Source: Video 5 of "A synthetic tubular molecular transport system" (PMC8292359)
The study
The authors build hollow filaments by joining DNA origami "barrel" units (each about 64 nm long, inner diameter about 15 nm) end to end. A rod-like DNA "piston" about 40 nm long is loaded inside, and both filament ends are capped. They use single-molecule fluorescence to study how the piston behaves in the tube. The system is synthetic and cell-free.

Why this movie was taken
It is one example recording of a single filament after invader DNA strands were added to release the piston from its docking site; no electric field is described for this movie. Filaments are held on a coated glass surface by biotin-NeutrAvidin. Barrels carry Cyanine-5 (red) and the piston carries Cyanine-3 (green); the two TIRF channels are merged, so overlap looks yellow. Dyes bleach over time. Playback is real time; the methods give 10 frames per second per channel. Each camera pixel is 104 nm, and the view is enlarged. No clock or scale bar is visible, and the temperature of this recording is not stated (20-35 °C in general).

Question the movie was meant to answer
After the release treatment, what does the piston signal do over time relative to its filament?

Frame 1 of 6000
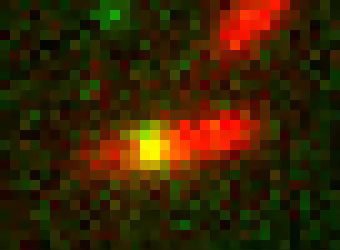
The system is a synthetic linear transporter: DNA origami barrels stacked end to end form a hollow track, and a rod-like DNA piston sits in the bore. At about 40 nm long, the piston is shorter than one barrel, and caps at both ends should keep it from escaping. Docking strands first hold it in place; invader strands are meant to pair with the docking strands and displace them. No motor or fuel drives the piston after that, so a freed piston should move only by thermal collisions, a one-dimensional random walk slowed by wall friction, sticking or defects at barrel joints. The movie tests whether release gives such motion.

Here the Cy3 piston lies within a Cy5 filament roughly 1.5-2 µm long after allowing for optical blur, perhaps 25-30 barrels. The piston sits off-centre, nearer the filament's dimmer end; that dimness probably reflects uneven labelling or bleaching. Its compact spot is diffraction-limited, so it marks a position rather than the piston's size, and one frame cannot distinguish docked, stuck or momentarily slow. A neighbouring filament shows no clear piston, and a faint Cy3 spot away from both filaments is probably a stray piston or free dye on the glass.

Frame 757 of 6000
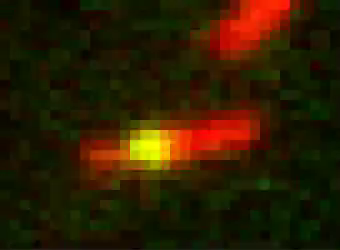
The piston is free and already shuttles quickly along the bore, so it was released rather than docked for this interval. It turns up anywhere along about 1.1 µm of the tube and passes the middle of that range at least 38 times, ending roughly where it began. The filament and its neighbour stay put, which rules out drift.

Each camera exposure is repeated for about ten movie frames, so this interval holds only 77 exposures, nominally 7.6 s. Positions one exposure apart differ by about 0.5 µm, as much as unrelated positions would. A thermally driven rod in a closed tube does this once it explores the whole tube between exposures. Treated as free steps, these moves imply at least 1 µm²/s, and the true value is probably higher because the ends cut the steps short. No wall sticking is evident.

The explored range is about 0.6 µm shorter than the 1.7 µm Cy5 filament, with more of the unvisited length at the far end. A blockage, inner cap or misplaced joint might stop the piston there, but a small offset between the dye channels could explain part of the asymmetry.

The starting-side end stays dimmer than the middle throughout, so uneven labelling is likelier than sudden bleaching.

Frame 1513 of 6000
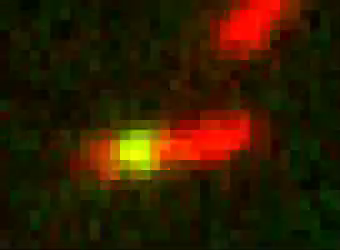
The released piston keeps sweeping the bore in both directions, and it reaches both ends of its range many times. Over 76 exposures, nominally 7.6 s, it passes the middle at least 36 times, while the filament stays put. It is found close to the starting-side limit in 7 exposures and close to the far limit in 11, and it leaves both again. Turning back at the same two places fits confinement by caps or other obstacles, although contact is below resolution.

The piston's steps between exposures are about 0.5 µm, and five exceed 0.9 µm, nearly the whole accessible length. These steps are as large as the distance between unrelated positions in the tube, so the piston forgets where it was within about 0.1 s. Short and long steps simply mix, as expected for a random walk that the ends keep folding back, and nothing here calls for a trap at the wall or at a barrel joint.

One compact Cy3 spot persists on the track at steady brightness, so the piston has neither escaped nor begun to bleach visibly.

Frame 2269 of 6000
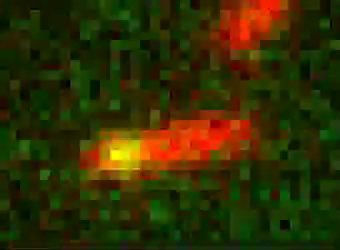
The piston is still free and goes back and forth between the two halves of the bore at least 30 times. The interval holds 77 exposures, nominally 7.6 s, and the piston reaches both limits of its range repeatedly while the filament holds its place. Thermal diffusion in a fixed, closed tube remains the simplest reading.

Successive positions still differ by about 0.5 µm, and six steps exceed 0.9 µm. The piston visits the far half often, but between those visits it keeps returning to the starting side, so a rough joint or sticky patch there is not needed. At most, positions one exposure apart are slightly more alike than chance would give, which is too weak to show slowing.

The piston's Cy3 falls to about half its earlier brightness relative to background noise. The display is stretched to the brightest Cy3 in each exposure, so the noise looks stronger as the dye dims. Some of the piston's dyes have probably bleached, though blinking or a change in focus could contribute. The dimmer spot is still compact and on the track.

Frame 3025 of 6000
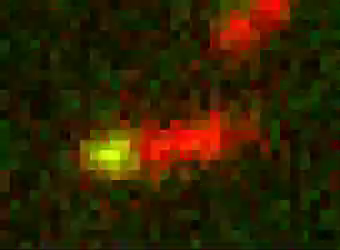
The piston remains highly mobile, passing the middle of the bore at least 44 times in 76 exposures, nominally 7.6 s. It reaches both limits of its range and ends close to the starting-side one, while the filament stays fixed. Its steps average about 0.55 µm, and seven of them exceed 0.9 µm.

Positions one exposure apart are no more alike than positions drawn at random from the same range. Diffusion therefore erases the piston's memory of position within about 0.1 s, and no place along the wall holds it for a noticeable time. The piston is about equally likely to be found near either limit, which argues against a steady push in one direction.

In one exposure Cy3 stretches along the filament to about one and a half times its usual length, perhaps because the piston moved while light was being collected, though noise or compression could do the same.

The piston's Cy3 holds steady, so its earlier loss of brightness does not continue here. Both Cy5 ends begin to dim relative to the middle, the far end more clearly, which probably reflects bleaching of weakly labelled end barrels.

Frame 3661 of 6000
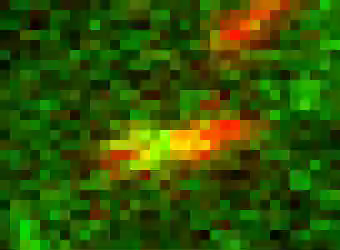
The piston is still diffusing freely, leaving the starting-side limit at once and crossing the middle of the bore at least 30 times in 65 exposures, nominally 6.4 s. Its steps again average about 0.5 µm with no memory from one exposure to the next, so its motion is as fast as before. Free steps of that size imply more than 1 µm²/s, and the ends of the tube hide any faster motion. The filament stays anchored throughout.

The piston is found near its starting-side limit in 18 exposures and near the far limit in only 6. It may favour that end, through a slightly stickier wall or a bend, but it leaves again each time and the imbalance could still be chance.

Finally, Cy3 becomes a dim streak about 0.7 µm long over the starting-side and middle parts of the filament. The piston probably moved while light was being collected, spreading its light along the bore. Spreading alone makes the background look noisier, because the display is stretched to the brightest Cy3. The streak's total light is somewhat low, so blinking may contribute.

Both Cy5 ends keep dimming relative to the middle, yet the piston still travels to the same limits, so the tube has not shortened there.

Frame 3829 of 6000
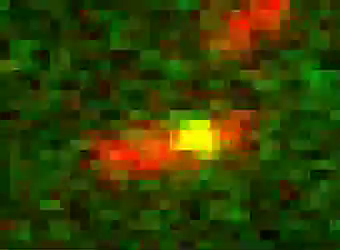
The piston is still diffusing back and forth in the bore, passing the middle about seven times in 18 exposures, nominally 1.7 s. It ranges from the starting-side limit to just over 0.25 µm past the filament's centre and is not seen at the far limit in this short interval. The filament stays fixed.

The piston's steps are a little smaller than before, about 0.35 µm, and none spans the whole range. Treated as free steps they imply about 0.6 µm²/s as a lower limit. Successive positions are slightly alike, which hints at a briefly slower spell, perhaps from wall contact, but so few exposures could show this by chance. A visit to the starting-side limit ends within about 0.2 s, so nothing there holds the piston for long.

The compact Cy3 spot returns right after the streak, so lasting bleaching did not cause it. Cy3 broadens again in two later exposures, over about 0.65-0.7 µm, while its total light stays about normal. That favours motion during light collection over blinking. Such streaks are more frequent here than before, so the piston probably moved in bursts.

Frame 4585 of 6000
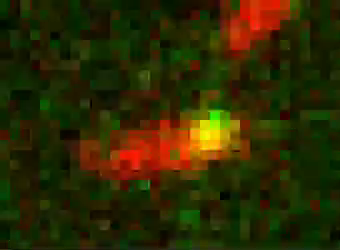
The piston remains mobile and confined, passing the middle of the bore at least 34 times in 76 exposures, nominally 7.6 s. It reaches the starting-side limit in 8 exposures and the far limit in 12, turning back each time, while the filament stays fixed. Turning at the same two places fits a closed tube, though contact with a cap is below resolution.

Its steps average about 0.45 µm and six exceed 0.9 µm, so it again nearly forgets its position between exposures 0.1 s apart. Repeated visits to the same far-end place come from the limit on travel there and do not show sticking.

A second Cy3 spot appears off the track near the far end for two successive exposures, about 0.2 s, and then vanishes. The piston's own spot stays inside the tube in both, so the visitor is probably stray dye or a passing free piston, not an escape.

Both Cy5 ends are now much dimmer than the middle. The piston still reaches its old limits, so those barrels are still in place but carry less active dye, or lie farther from the glass.

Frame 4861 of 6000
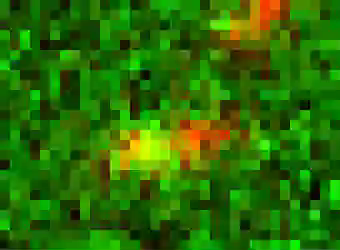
The piston goes on crossing the whole bore, passing the middle at least 11 times in 29 exposures, nominally 2.8 s. From the far half it jumps about 1 µm to the starting-side limit and back within 0.2 s. It then stays in the starting-side half for six exposures, about 0.6 s, before returning to the far half. Later it goes from the starting-side limit to the far limit in one exposure, and visits both again before ending on the starting side. The filament stays fixed.

The piston's steps average 0.5 µm, as large as the distance between unrelated positions, so no overall slowing is present. The six-exposure stay covers only about 0.2 µm and could reflect brief wall contact or a rough joint. A piston that picked its place at random would produce a run this long about as often, so the stay does not show sticking. Firm re-docking is ruled out by the crossings that follow.

Near the end, the piston's Cy3 falls to about half its recent brightness, and the background looks noisier because the display is stretched to match. Blinking, partial bleaching or a focus change could cause this, and positions become less precise.

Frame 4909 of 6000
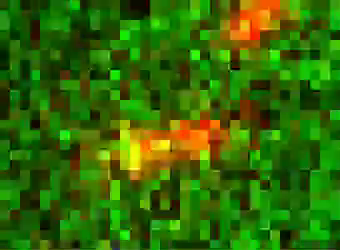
The piston lingers in the starting-side half of the bore, then slips closer to that end. Only six exposures fall in this interval, nominally 0.5 s. The first four find it within about 0.05 µm of one place, the next about 0.3 µm nearer the starting-side limit, and the last within 0.1 µm of that. The filament stays fixed.

A piston that usually jumps about 0.5 µm between exposures would seldom stay within 0.05 µm for four in a row. This is the tightest cluster so far and the best candidate for a real pause, lasting about 0.3-0.4 s, probably at a rough joint or through wall contact. However, with several hundred exposures already recorded, one such cluster can also arise by chance. The later shift shows that any hold is reversible, unlike firm docking.

The piston's Cy3 stays at about half its former brightness throughout, so positions are less certain. The spot remains on the track, broadens as the piston shifts, and is narrow but faint in the last exposure. A weaker Cy3 patch then lies about 0.3 µm inward, which is within what the raised noise could produce.

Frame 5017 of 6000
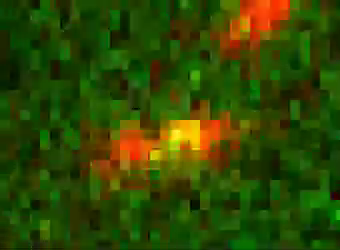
The piston crosses the whole bore again, so whatever detained it was reversible. In 12 exposures, nominally 1.1 s, it moves to the starting-side limit, then about 1.1 µm to the far limit in a single step, and straight back 0.9 µm. It stays in the starting-side half for the next seven exposures, about 0.7 s, then jumps 0.9 µm to the far limit and comes back to just past mid-filament. The filament stays fixed.

These steps average about 0.5 µm between exposures, which for free diffusion implies at least 1 µm²/s, with the ends of the tube limiting every long step.

Three successive exposures late in the starting-side stay lie within about 0.05 µm of one another. A rough joint or sticky wall patch may favour that place, but short runs like this are expected by chance, and the piston leaves it within a single exposure.

In one exposure of that stay Cy3 spreads over about 0.6 µm with no loss of total light, which favours motion while light was collected over blinking. Cy3 otherwise remains dim but compact and on the track.

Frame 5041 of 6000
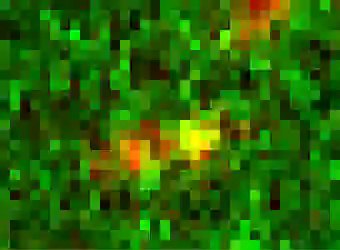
The piston carries on outward from just past mid-filament, reaches the far limit of its range, then turns back while remaining in the far half. It moves about 0.3 µm outward and then about 0.2 µm inward in two successive exposures, nominally 0.2 s in all, while the filament stays anchored. Turning there fits diffusion in a closed tube, but contact with a cap is below resolution. As free steps, these moves imply about 0.3 µm²/s, and two small steps are well within the scatter of a faster random walk.

The interval contains only three distinct exposures. Views that share the same pixel noise repeat one of them and give no evidence of a pause.

A weaker Cy3 patch lies about 0.5 µm toward the starting side, slightly off the filament axis, in the last exposure. Background noise is high because the piston's own Cy3 is still dim, so the patch is more likely noise or compression than a second piston or motion blur.

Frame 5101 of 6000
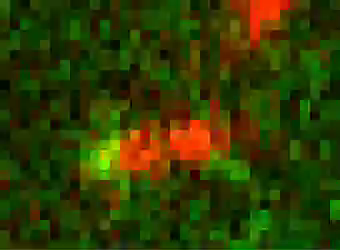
The piston sweeps the whole bore in under a second, with no sign of being held anywhere. Seven exposures, nominally 0.6 s, follow it from the far half: it moves about 0.1 µm, then 0.4 µm inward, and another 0.4 µm to the starting-side limit. It comes back in two steps of about 0.5 µm, then crosses about 1.1 µm to the starting-side limit in the final 0.1 s. The filament stays fixed, and turning back at that limit fits the closed tube, though cap contact remains unresolved.

As free steps, these moves imply about 1.5 µm²/s, again a lower limit because the ends confine the motion; with so few steps, the last crossing weighs heavily.

During the inward run Cy3 spreads over more than half a micrometre, but at the limits it is compact. If light were collected for the whole 0.1 s, a piston this fast should blur over half a micrometre or more every time. The usually compact spot therefore suggests that light is collected for only a small part of each interval, or that the piston pauses between hops.

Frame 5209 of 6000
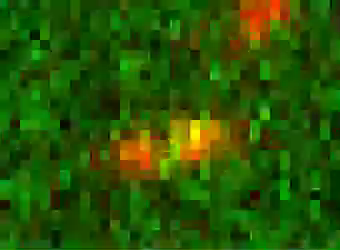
The piston keeps sweeping the bore and visits both ends within 12 exposures, nominally 1.1 s. It moves inward and returns to the starting-side limit, then goes past mid-filament and back to the starting side. It moves out to the middle and back to the limit, then crosses about 1.1 µm to the far side in one step. After one exposure in which it is hard to place, it is at the far limit and then about 0.25 µm inward. The filament stays fixed.

The piston returns to the starting-side half several times, but each stay lasts only one to three exposures, so neither the cap nor the nearby wall detectably holds it. Its steps, about 0.65 µm, are as large as the distances between unrelated positions, as expected when it explores the whole tube between exposures.

In the one unclear exposure, Cy3 is faint and spread along the starting-side and middle barrels, perhaps through blinking or motion while light was collected. A brighter spot appears off the track in that exposure only, probably stray dye. The piston's compact Cy3 is back in the next exposure, so it was neither bleached nor lost. Last, Cy3 lies dim and diffuse across the far half.

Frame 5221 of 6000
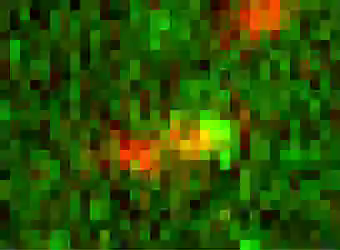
The piston moves outward to the far limit of its range. Only two exposures fall in this interval, nominally 0.1 s apart, and Cy3 shifts about 0.2 µm between them, while the filament and its neighbour stay fixed. As a free step this implies about 0.2 µm²/s, though the diffuse starting signal makes the figure rough. A single small step fits ordinary thermal diffusion and needs no push toward this end.

Cy3 is now easier to see as a spot, so the earlier diffuse signal was not lasting bleaching. The piston probably roamed less while light was being collected, perhaps because an obstacle or cap blocks one direction or the wall briefly slows it, but blinking or noise could also sharpen the spot.

The spot stays at the filament's tapering Cy5 edge, with no sign of escape. The Cy5 there is now faint, and the piston's presence suggests that the tube continues at least this far. Views that share the same pixel noise repeat one exposure and cannot show that the piston paused there.

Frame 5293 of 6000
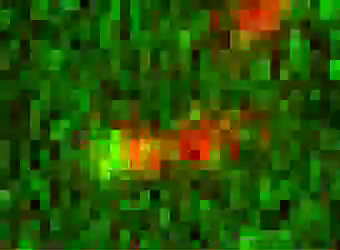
The piston keeps sweeping the whole bore, visiting both ends within eight exposures, nominally 0.7 s. From the far limit it moves about 0.8 µm to the starting side in one step, where three exposures find it within about 0.13 µm. It then crosses 0.8 µm back, retreats about 0.55 µm toward the middle, returns to the far limit, and finally crosses about 1 µm to the starting-side limit. The filament stays fixed, so these are moves inside the tube.

As free steps they imply about 2 µm²/s. However, they are already as large as jumps between unrelated positions in a closed tube this long, so tube length limits them and the piston may be faster. The visits to both ends argue against a lasting preference for one side.

Three far-end visits fall within about 0.1 µm, where an obstacle or cap probably limits travel. Each was followed by a departure within one exposure, so nothing holds the piston there for a detectable time. Cy3 is dim but distinct, with no sign of escape.

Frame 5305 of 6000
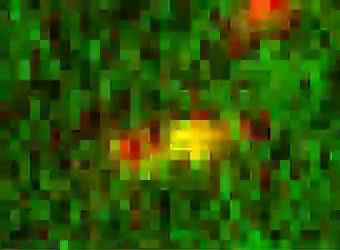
The piston leaves the starting-side limit and runs back into the far half of the bore, so its latest visit to that end was only a brief stop. Its Cy3 shifts about 0.8 µm between two successive exposures, while the filament and its neighbour stay fixed. The signal now overlaps the strongly labelled barrels and spreads over about 0.55 µm, still short of the far limit. The spread probably combines optical blur with motion while light was being collected, since Cy3 loses no total brightness.

With exposures nominally 0.1 s apart, that one step would imply about 3 µm²/s. A single step is a rough guide, and the tube length caps how large it can be, but it supports diffusion well above 1 µm²/s. The later views share their pixel noise because they repeat one exposure, so they cannot show a pause.

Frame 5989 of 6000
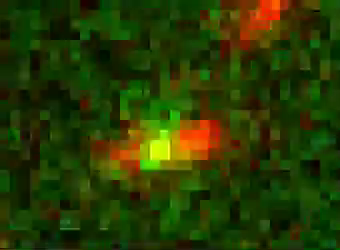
The piston is still free and confined as the recording nears its end, so release has lasted and nothing has trapped it permanently. It passes the middle of the bore at least 30 times in 70 exposures, nominally 6.8 s, ending near mid-filament, while the filament stays fixed. Its steps still average about 0.45 µm and are nearly independent from one exposure to the next.

The piston's limits are unchanged: it still travels about 1.1 µm, visiting the starting-side limit 15 times and the far limit 6 times, with many positions between. Cy5 at both filament ends is now well under half the middle's brightness, yet the piston reaches the dim starting-side barrels as before. Those barrels are therefore still in place, and the apparent shortening reflects dye loss or weaker excitation there.

The piston's Cy3 brightens about twofold early in the interval and stays clear, so the earlier dim spell was not lasting bleaching. Blinking or a small change in focus could explain it.

A Cy3 spot off the track comes and goes at one place late in the interval, probably a dye or stray piston stuck to the glass. The contrast confirms that the piston's motion is not drift.

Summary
Stacked DNA origami barrels form a hollow tube, and a shorter DNA rod, the piston, sits in its bore. Invader strands should displace the docking strands and free the piston, while end caps keep it inside. With no motor, thermal collisions should then drive a one-dimensional random walk.

The movie holds 600 distinct exposures, each repeated for about ten movie frames, so at 10 exposures per second it lasts about 60 s. In frame 1 the Cy3 piston lies off-centre in a Cy5 filament about 1.7 µm long. From the first second it crosses the bore back and forth, and this continues with no lasting change to frame 5989. Cy3 roughly halves between about frames 1500 and 2250, dips again around frames 4850-5340, then partly recovers. The filament stays anchored throughout.

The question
After the release treatment, the piston signal moves back and forth within the same 1.1-1.2 µm stretch of its filament, without a consistent direction, and stays on the track to the end. The fixed filament rules out drift. Positions one exposure apart differ by about 0.5 µm and are almost unrelated (correlation about 0.05), whereas in the study's longest-range example they remain strongly alike (about 0.9). This piston therefore explores its whole range within about 0.1 s. For simple diffusion that needs roughly 3 µm²/s or more, and the supplement indeed calls it the fastest particle. Confined thermal diffusion is the simplest reading.

The movie answers clearly that this piston is mobile and confined. It gives only a lower limit for diffusion, because the tube ends and the exposure rate hide faster motion, and cap contact is unresolved. Without an untreated filament, it cannot show that invader strands caused the mobility.

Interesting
1. The piston's range is about 0.5 µm shorter than the Cy5 filament, with more unvisited length at the far end. A blocked joint or a cap lying inside the filament could stop it. Confidence is moderate for the gap and low for the cause; dye-channel offset could explain some asymmetry. Two-colour bead registration and a labelled cap would test this.

2. Cy3 is usually almost as compact as the optics allow, although the piston moves half a micrometre between exposures; clear streaks appear in only about 16 of 600 (for example 3661, 3801 and 4961). Either light is collected for only a few milliseconds per interval, or the piston hops between short pauses. The best pause candidate, around frames 4861-4891, lasts about 0.3-0.4 s but could be chance. Faster recordings with known exposure times would separate these.

3. Cy5 at both ends fades relative to the middle, mostly after frame 2000, so the visible filament shortens from about 1.7 to 1.25 µm. The piston's limits do not change, so the barrels it visits remain. Faster bleaching of weakly labelled ends, or ends rising in the TIRF field, could explain this. Confidence is low on the cause; denser anchoring and fresh Cy5 staining would help.

